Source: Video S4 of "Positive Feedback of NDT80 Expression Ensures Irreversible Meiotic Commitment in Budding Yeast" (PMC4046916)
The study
The authors put single Saccharomyces cerevisiae cells (W303 background) in microfluidic chambers, induce meiosis with nutrient-poor sporulation medium, then flow in nutrient-rich synthetic complete medium at different meiotic stages and follow each cell. They test the role of the transcription factor Ndt80, which switches on middle meiosis genes and also its own gene.

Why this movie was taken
It is an example from the strain in which both Ndt80-binding sites (MSE1 and MSE2) are deleted from the NDT80 promoter, so Ndt80 cannot enhance its own transcription; Ime1 can still activate the gene. The caption does not name the strain; the text cites the movie for it. The cell was in metaphase I when complete medium was added. Spc42-mCherry (red) marks spindle pole bodies; GFP-Tub1 (green) marks spindle microtubules; Zip1-GFP (also green) marks the synaptonemal complex. Single panel, fluorescence apparently over a transmitted-light (DIC) image. Images every 10 min for 420 min at 25°C; no clock or scale bar visible.

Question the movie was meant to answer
What does a cell of this strain do after complete medium is added in metaphase I?

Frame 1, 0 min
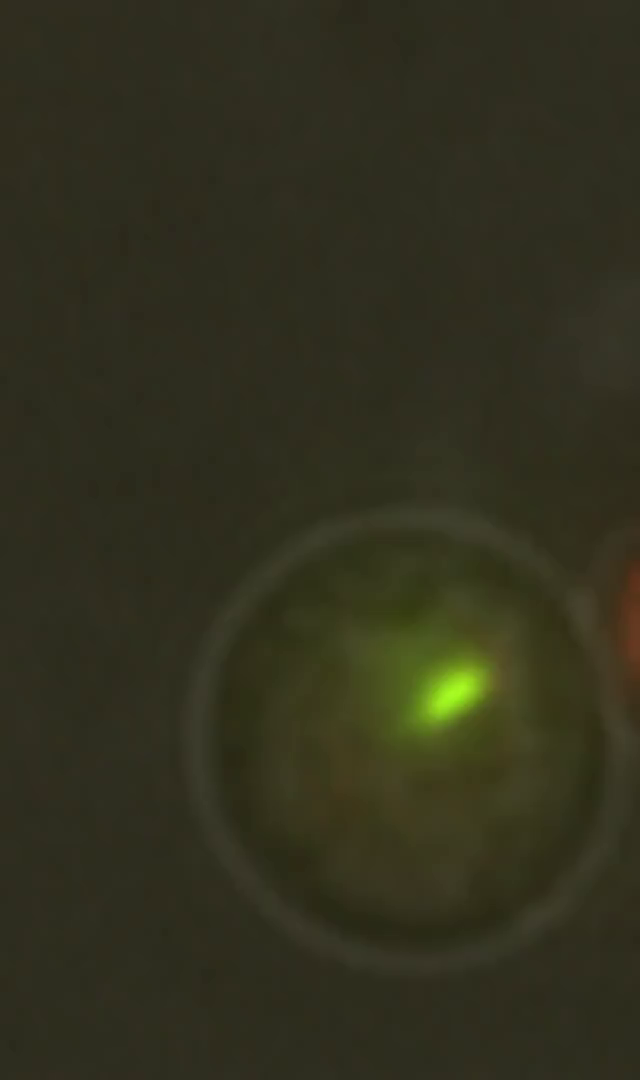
This diploid yeast cell has been starved into meiosis and is held in metaphase I, where a short bipolar spindle pulls on paired homologs still linked by cohesin. The frame supports this: GFP-Tub1 forms one compact bar inside a round, unbudded cell, with none of the stretching expected at anaphase I. Spc42-mCherry foci are not clearly resolved at its ends, so bipolarity is inferred from the bar's shape. A dim halo, a fifth of the bar's brightness or less, spreads to one side of it. Zip1-GFP shares the channel, so this is probably Zip1 left in the nucleus after most of the synaptonemal complex came apart, perhaps with some free tubulin.

From other work, Ime1 starts NDT80 transcription, and Ndt80 then binds the MSEs in its own promoter and amplifies it. The resulting surge drives middle genes, including B-type cyclins [PMC2882377] and the polo kinase CDC5 [PMC8533733], that carry cells out of prophase, through both divisions and into spore formation. Once past prophase, wild-type cells normally finish meiosis even if food returns [PMC3369947].

This strain lacks the feedback loop, yet its spindle shows that Ime1-driven Ndt80 was probably enough to reach metaphase I. Complete medium should now shut down Ime1. The test is whether the cell still completes two divisions, or abandons meiosis and buds.

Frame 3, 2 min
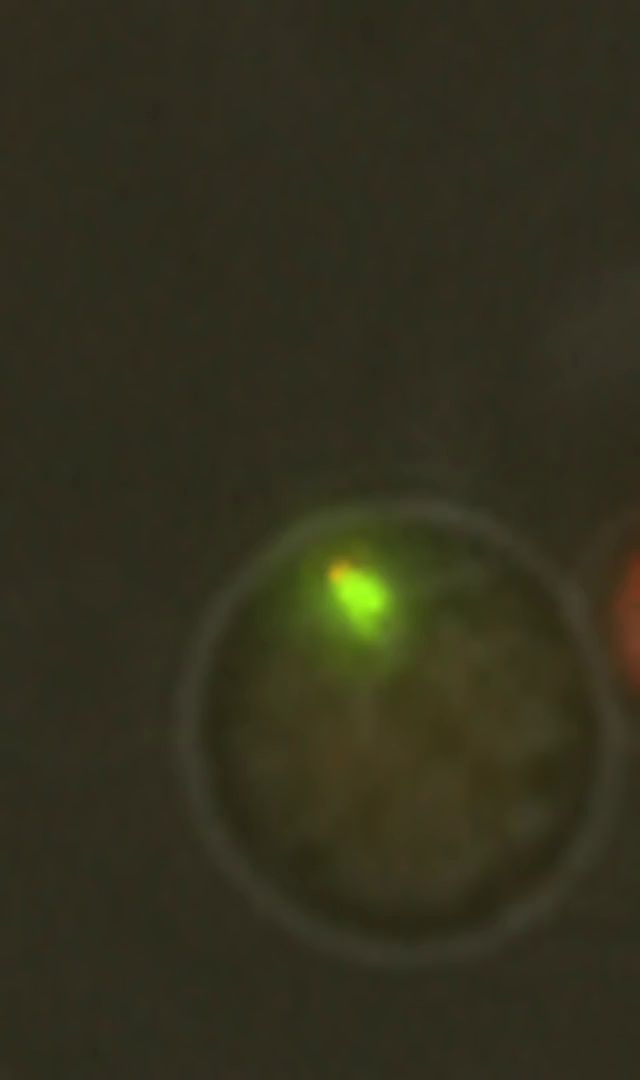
The spindle has moved to the cell edge and swung to a new orientation, but the cell has not entered anaphase I. The GFP-Tub1 bar, previously deeper inside the cell, now lies just beneath the cortex and is still short, if somewhat broader, so cohesin probably still holds the homologs together. One Spc42-mCherry focus is now resolved at its cortex-facing end, giving direct evidence for one spindle pole. The other is not visible, so bipolarity remains an inference; the spindle may be tilted out of focus.

Cytoplasmic microtubules from the poles, pulling or pushing against the cortex, probably moved the nucleus and its spindle together, though no such microtubules are clearly resolved. With images acquired every 10 min, the move probably spans one such interval, longer than the labels imply. The cell remains round and unbudded, so it shows neither meiotic progress nor a return to mitosis yet.

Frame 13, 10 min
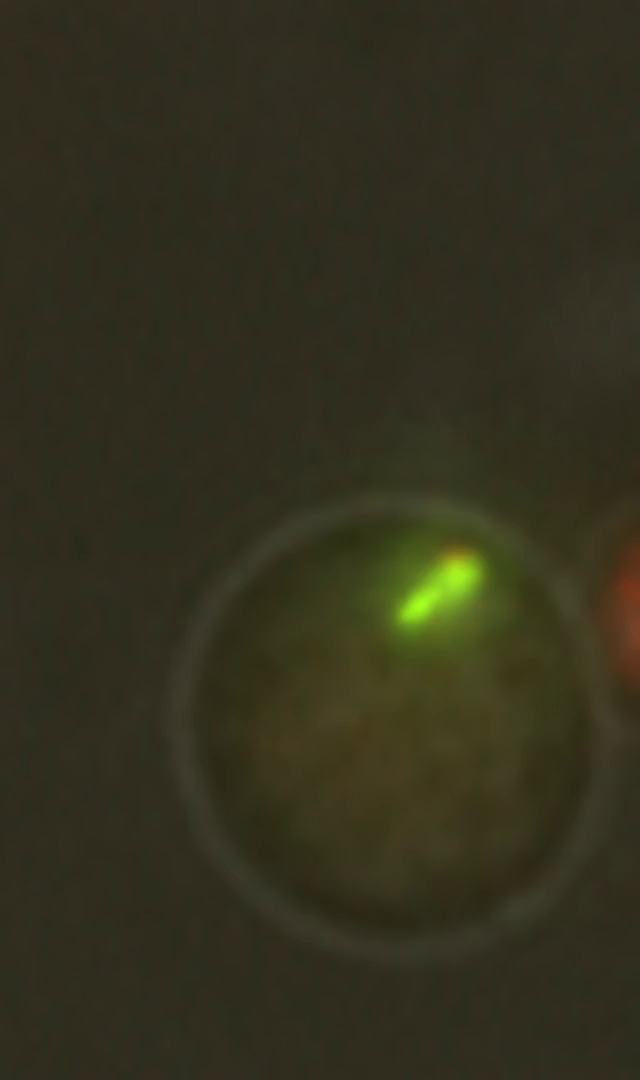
The cell is still in metaphase I, and its spindle is moving along the cortex without elongating into anaphase. The GFP-Tub1 bar has shifted to a neighbouring stretch of cortex and turned through roughly a right angle. It now lies flatter in focus as a slim rod about a quarter of the cell's width. Its slightly greater length and narrower shape probably reflect less tilt rather than real elongation.

The rod is now two-lobed with a dimmer middle, the pattern expected when microtubules from two poles are densest near each pole and sparser where they meet. This strengthens the case for bipolarity, although Spc42-mCherry is still visible only at the cortex-facing end. That pole again lies nearest the cortex, consistent with cytoplasmic microtubules pulling there, though none are resolved.

Homologs are therefore probably still held by cohesin, with the anaphase-promoting complex not yet having triggered separase. With no bud either, the cell has not visibly responded to the complete medium.

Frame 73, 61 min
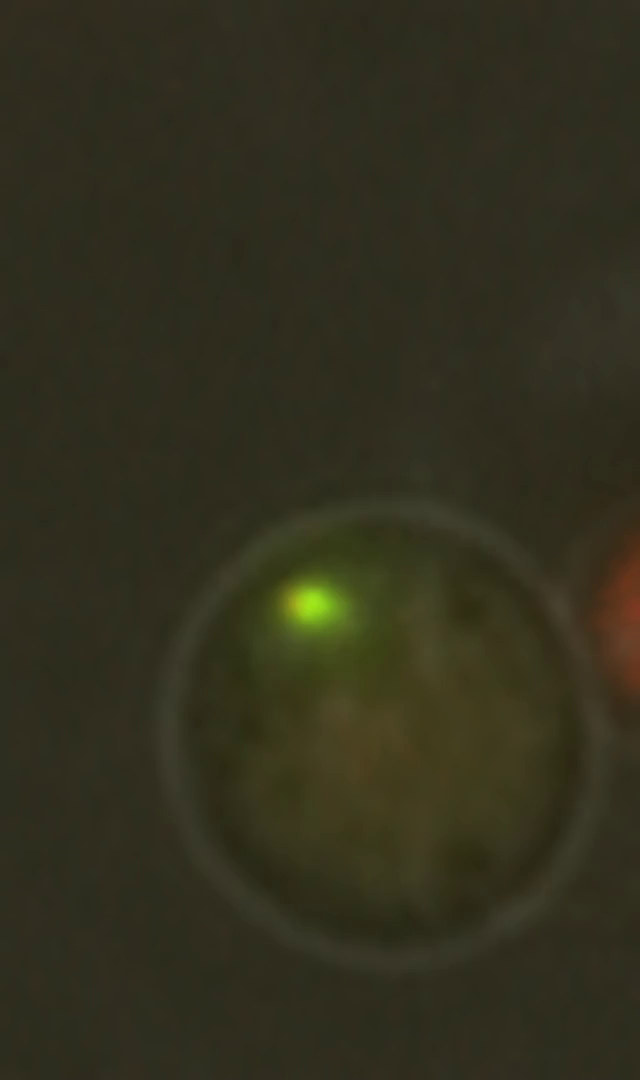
The cell shows no anaphase I, and it probably still has its spindle, seen at changing tilt as it travels along the cortex. The GFP signal first appears as a rod with a dimmer fan beside it and one Spc42-mCherry focus at its tip, then as two unequal lobes, and by 61 min as a compact spot beside that pole. At no sampled time does the spindle elongate or send two poles apart.

The fan need not be fraying microtubules. Zip1-GFP shares the channel, and cells fed at prometaphase I in the companion movies show a similar halo beside their spindles. Here the halo fades by about a third over the interval, which fits residual Zip1 being lost from the nucleus.

The GFP in and close around the spindle also falls by about half. Loss of Zip1 and a spindle standing nearly end-on, with one half out of focus, could explain this together, but some microtubule loss cannot be excluded. Only one pole is resolved, so the two-lobed shape alone does not prove bipolarity.

The visible pole stays close to the cortex, so cytoplasmic microtubules probably tow the nucleus. With no bud yet, a return to mitosis is not shown.

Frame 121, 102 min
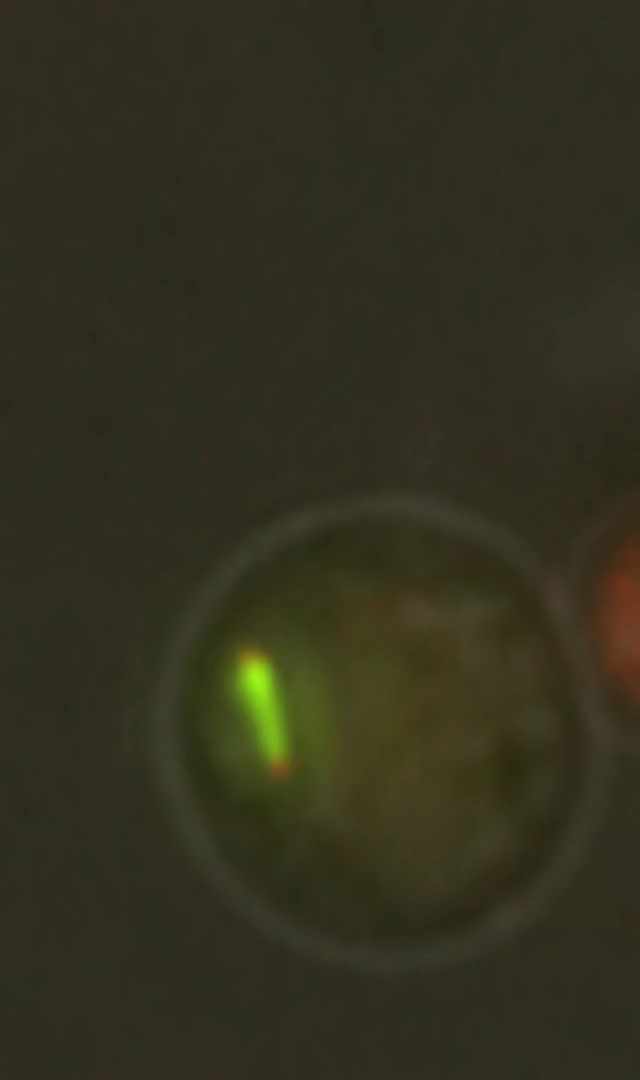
The cell still has a metaphase I spindle and has not entered anaphase I. Spc42-mCherry now marks both ends of a straight GFP-Tub1 rod, the first direct proof of two separated poles. Since 61 min the GFP-Tub1 signal has alternated between rod and compact spot from one view to the next, as expected of an intact spindle tipping in and out of the focal plane, although brief collapse and reassembly cannot be excluded.

The rod spans just over a quarter of the cell's width, little more than at 10 min, so homologs are probably still held together by cohesin. The spindle keeps sliding along the cortex; a faint curved extension at one end at 96 min may be cytoplasmic microtubules, which probably move it.

More than 100 min without anaphase is not by itself abnormal. In the companion movie of a cell that finishes meiosis, fed slightly earlier in prometaphase I, anaphase I came only about 270 min after feeding. Enough CDK activity probably remains here to maintain the spindle, but whether Ndt80 targets such as CDC5 are running low cannot be told from these markers. No bud has formed, so the cell has committed to neither fate.

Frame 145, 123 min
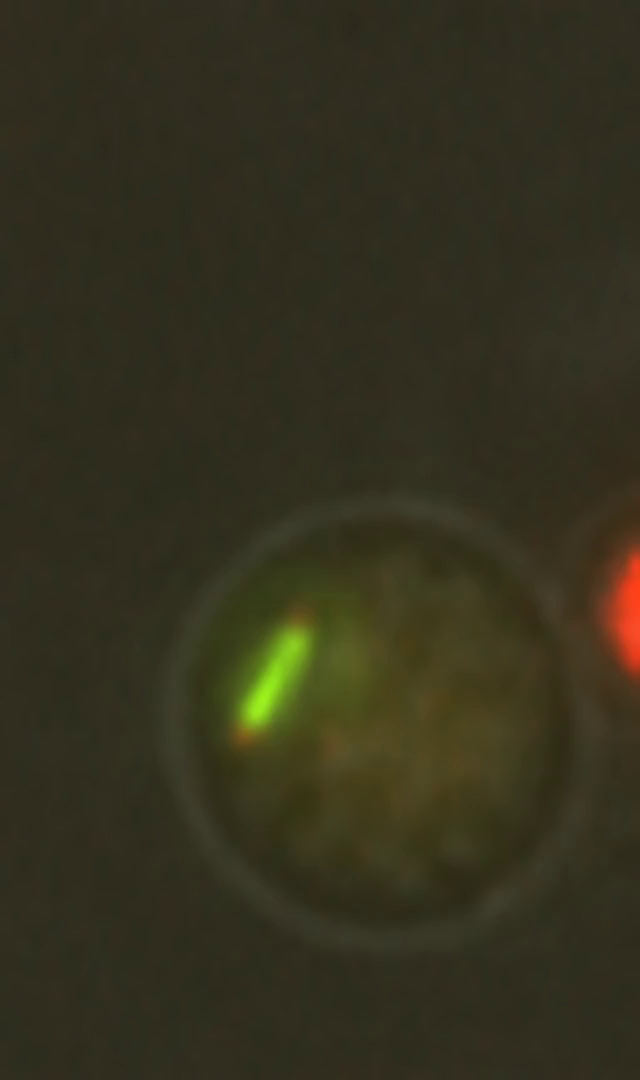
The cell is still holding a stable, bipolar metaphase I spindle more than two hours after complete medium arrived. Spc42-mCherry marks both ends of a straight GFP-Tub1 rod in three successive views.

The rod now spans about 0.3 of the cell's width, slightly more than before. With no stretched midzone or widely separated poles, this is not anaphase I, and less tilt could account for the gain. The spindle pivots about 40 degrees in one direction while staying on the same side of the cell, probably through cytoplasmic microtubules acting at the cortex, though none are resolved.

The persisting spindle suggests that CDK activity still supports it while cohesin cleavage has not been triggered. This may simply be slow metaphase I, which lasted longer still in the companion cell that finished meiosis. Too little Ndt80-driven CDC5 or other APC/C-promoting activity could also explain it, as could a spindle checkpoint signal from poorly attached homologs; tubulin and pole markers cannot separate these. No bud has formed, so return to growth remains unshown.

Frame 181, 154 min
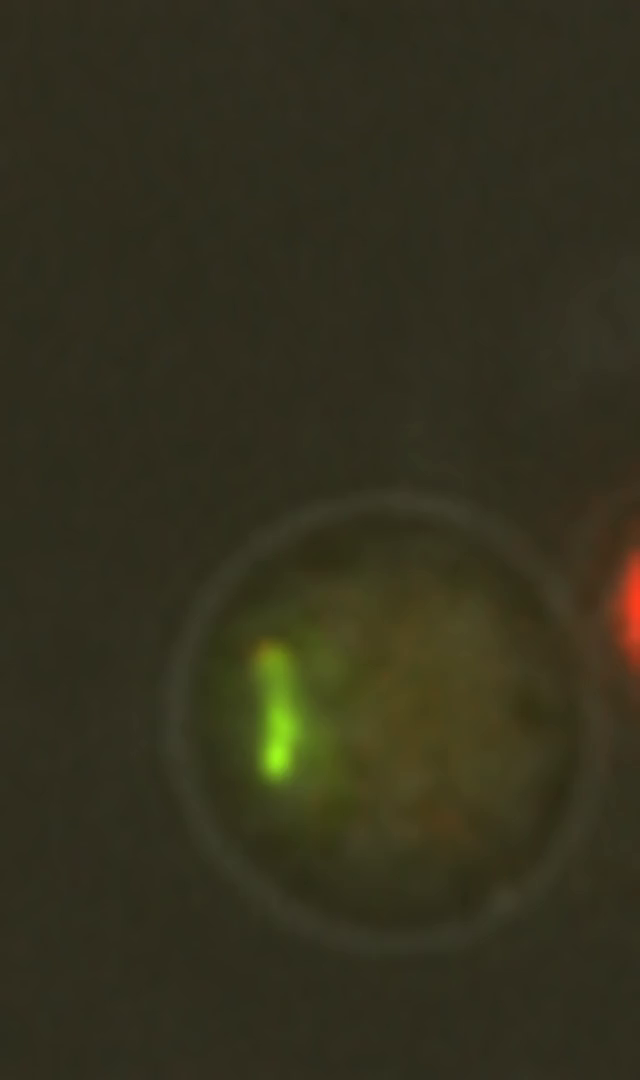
The cell is still held in metaphase I. Its spindle has kept a nearly constant length, between a quarter and 0.3 of the cell's width, for another half hour, so the slight gain I noted at 123 min was not the start of anaphase. In budding yeast, kinesin-5 motors push the poles apart while cohesin-linked chromosomes resist, so a steady length suggests that these forces remain balanced and that cohesin has not been cleaved.

The spindle is being moved and possibly bent, however. GFP-Tub1 shows a kinked rod at 133 min, which then swings about 40 degrees, straightens by 143 min and partly swings back. Cytoplasmic microtubules probably turn it, and the kink could reflect buckling or two offset microtubule bundles. By 154 min one half is dimmer and Spc42-mCherry is clear only at that end; tilt or microtubule loss could explain this, so one view does not establish disassembly.

The cell remains unbudded, showing that food has not yet visibly restarted mitotic growth.

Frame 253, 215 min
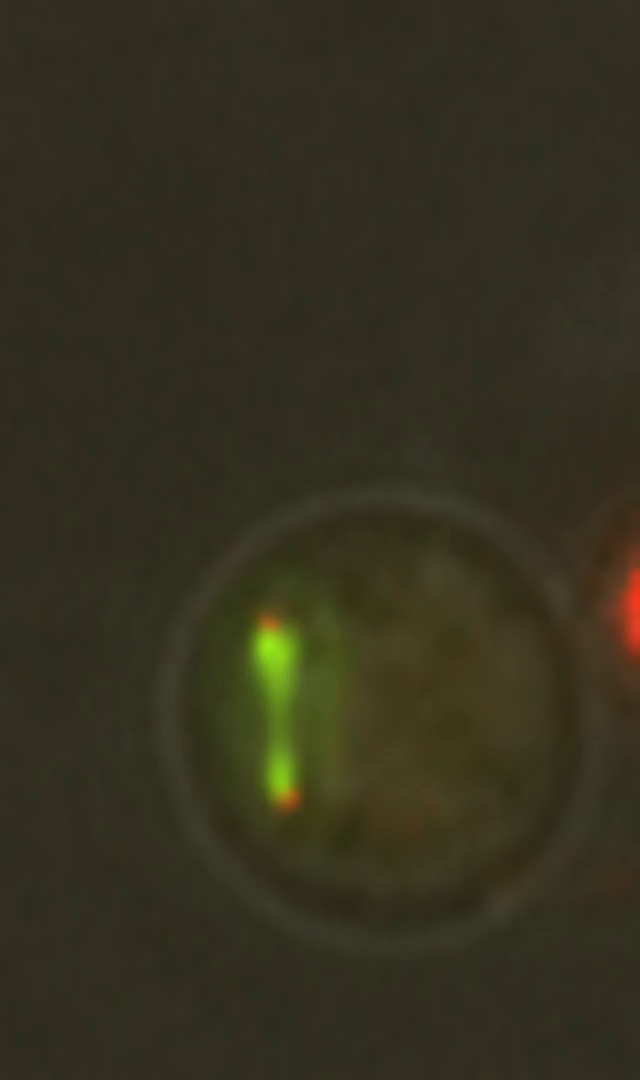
The cell still has an intact bipolar metaphase I spindle, whose length is fluctuating without any anaphase I being shown. Spc42-mCherry marks both poles and GFP-Tub1 is bright again in both halves, so the dimming at 154 min was probably tilt or focus rather than microtubule loss.

Pole separation rises to nearly 0.4 of the cell's width at 164 min, falls to just over a quarter by 184 min, then climbs at each later view to about 0.4. Because the first stretch reversed and the second barely exceeds it, changing tilt or fluctuation within metaphase explains both at least as well as a first step of anaphase. At 215 min GFP-Tub1 is concentrated near the poles and joined by a thin middle. That fits kinetochore microtubules clustered near each pole with a few interpolar microtubules bridging the gap, but neither marker shows chromosomes or cohesin.

The spindle also swings back and forth along the same cortex, probably moved by cytoplasmic microtubules. The cell remains unbudded more than three hours after feeding.

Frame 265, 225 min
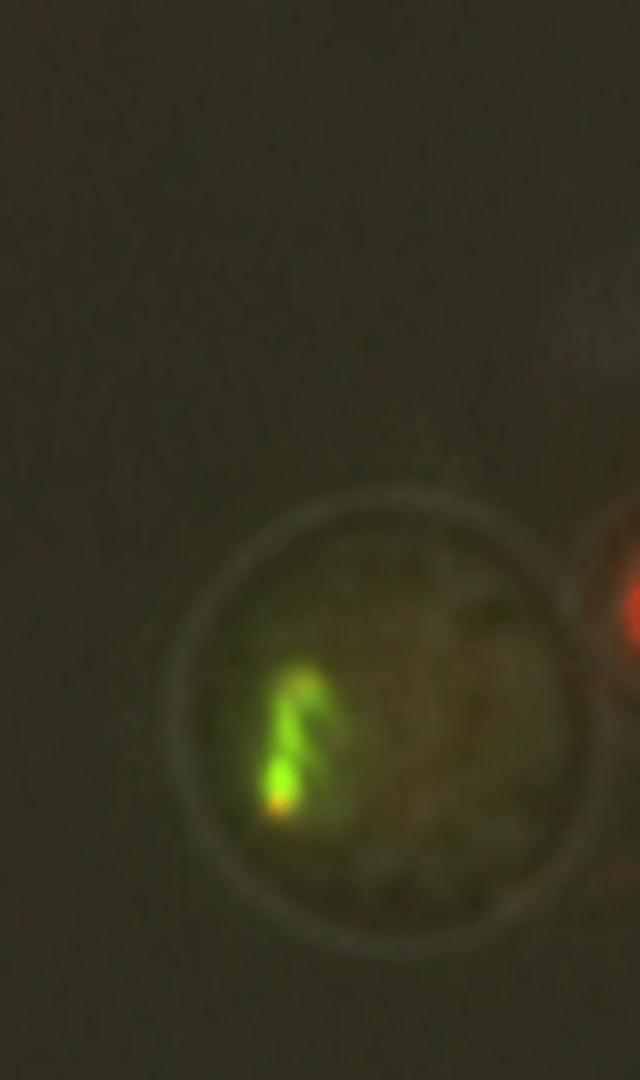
The cell shows no progress into anaphase I; its spindle is shorter and distorted. The separation between poles falls from about 0.4 to just under 0.3 of the cell's width. The far pole is now a dim, diffuse Spc42-mCherry signal while the near pole stays sharp, so much of this shortening is probably the spindle tilting out of focus. A committed anaphase should have driven the poles well apart in 10 min: in the companion cell that finished meiosis, they went from about half to nearly 0.9 of the cell's width in one such interval.

GFP-Tub1 no longer forms a simple rod: a faint strand hooks back from the far pole toward the cell interior, and another splays from the rod's middle. The hook could be cytoplasmic microtubules growing from that pole, a buckled spindle, or bundles lying out of line, and one view cannot decide. The cell is still unbudded, with neither meiotic division nor return to growth shown.

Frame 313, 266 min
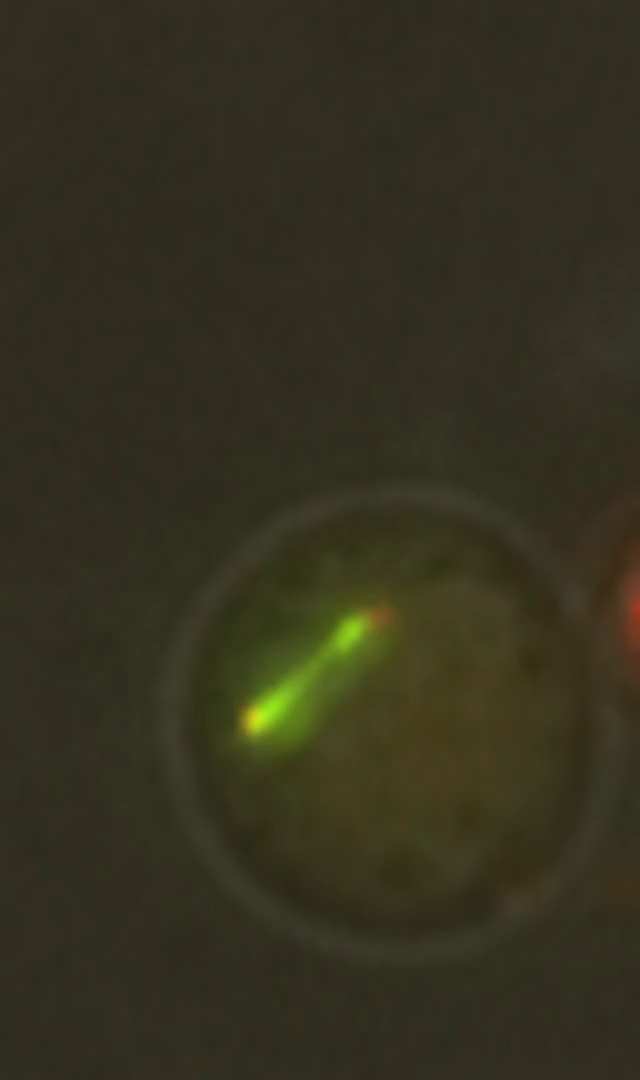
The cell is still held in metaphase I after more than four hours, with a spindle that bends and recovers but does not elongate into anaphase. At 239 min the two half-spindles lie at an angle, their GFP-Tub1 bundles running from separate Spc42-mCherry poles without lining up. By 246 min they form one straight rod again, so the distortion was reversible and not the start of disassembly. This makes buckling or offset bundles a better explanation for the hook at 225 min than cytoplasmic microtubules.

Pole separation varies between about 0.25 and just under 0.4 of the cell's width, with no lasting gain. The thin middle at 266 min resembles the one at 215 min, which led nowhere, so that shape alone does not signal cohesin cleavage.

Between 260 and 266 min the spindle swings, probably turned by cytoplasmic microtubules. Enough CDK activity probably persists to maintain it, without triggering separase. The cell remains unbudded.

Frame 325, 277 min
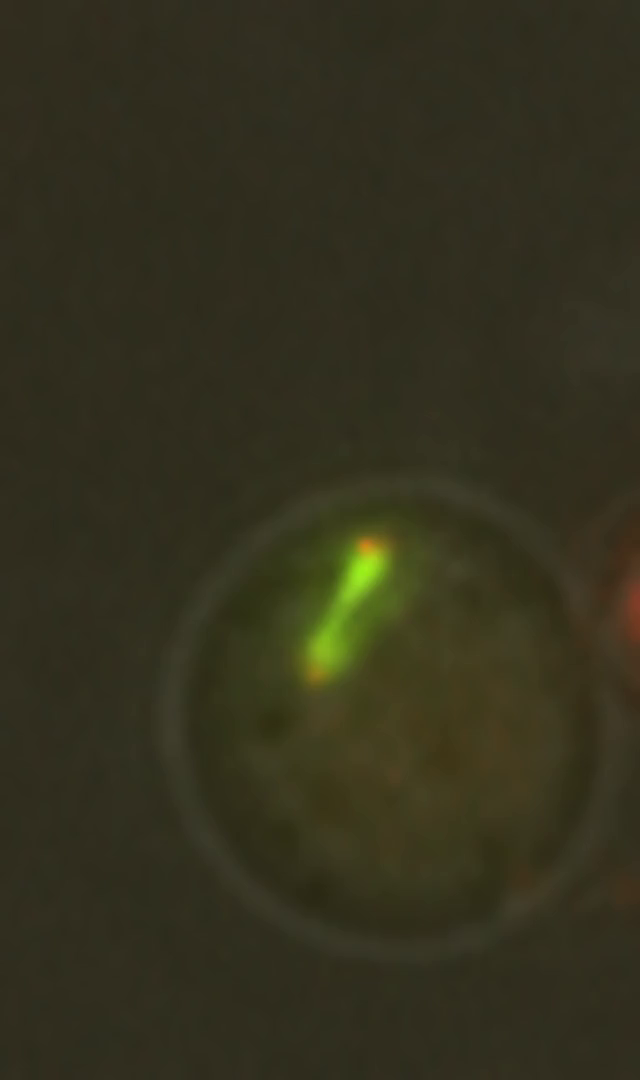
The cell remains in metaphase I, and its nucleus has been towed along the cortex without the spindle entering anaphase. Spc42-mCherry marks both ends of a straight GFP-Tub1 rod whose length falls from just under 0.4 to about a third of the cell's width, within the range seen for hours. The thin middle persists with no pole separation, again showing that this shape is not a sign of cohesin cleavage.

The spindle turns by roughly 30 degrees, and if it rotated the short way, the pole that faced the interior now lies closest to the cortex. Cytoplasmic microtubules from either pole may therefore engage the cortex in turn, though none are resolved. A faint GFP haze flanks the spindle and travels with it. This is probably nucleoplasmic tubulin or residual Zip1, which would fit the whole nucleus moving.

No bud has formed, so the cell has neither finished meiosis nor visibly resumed growth.

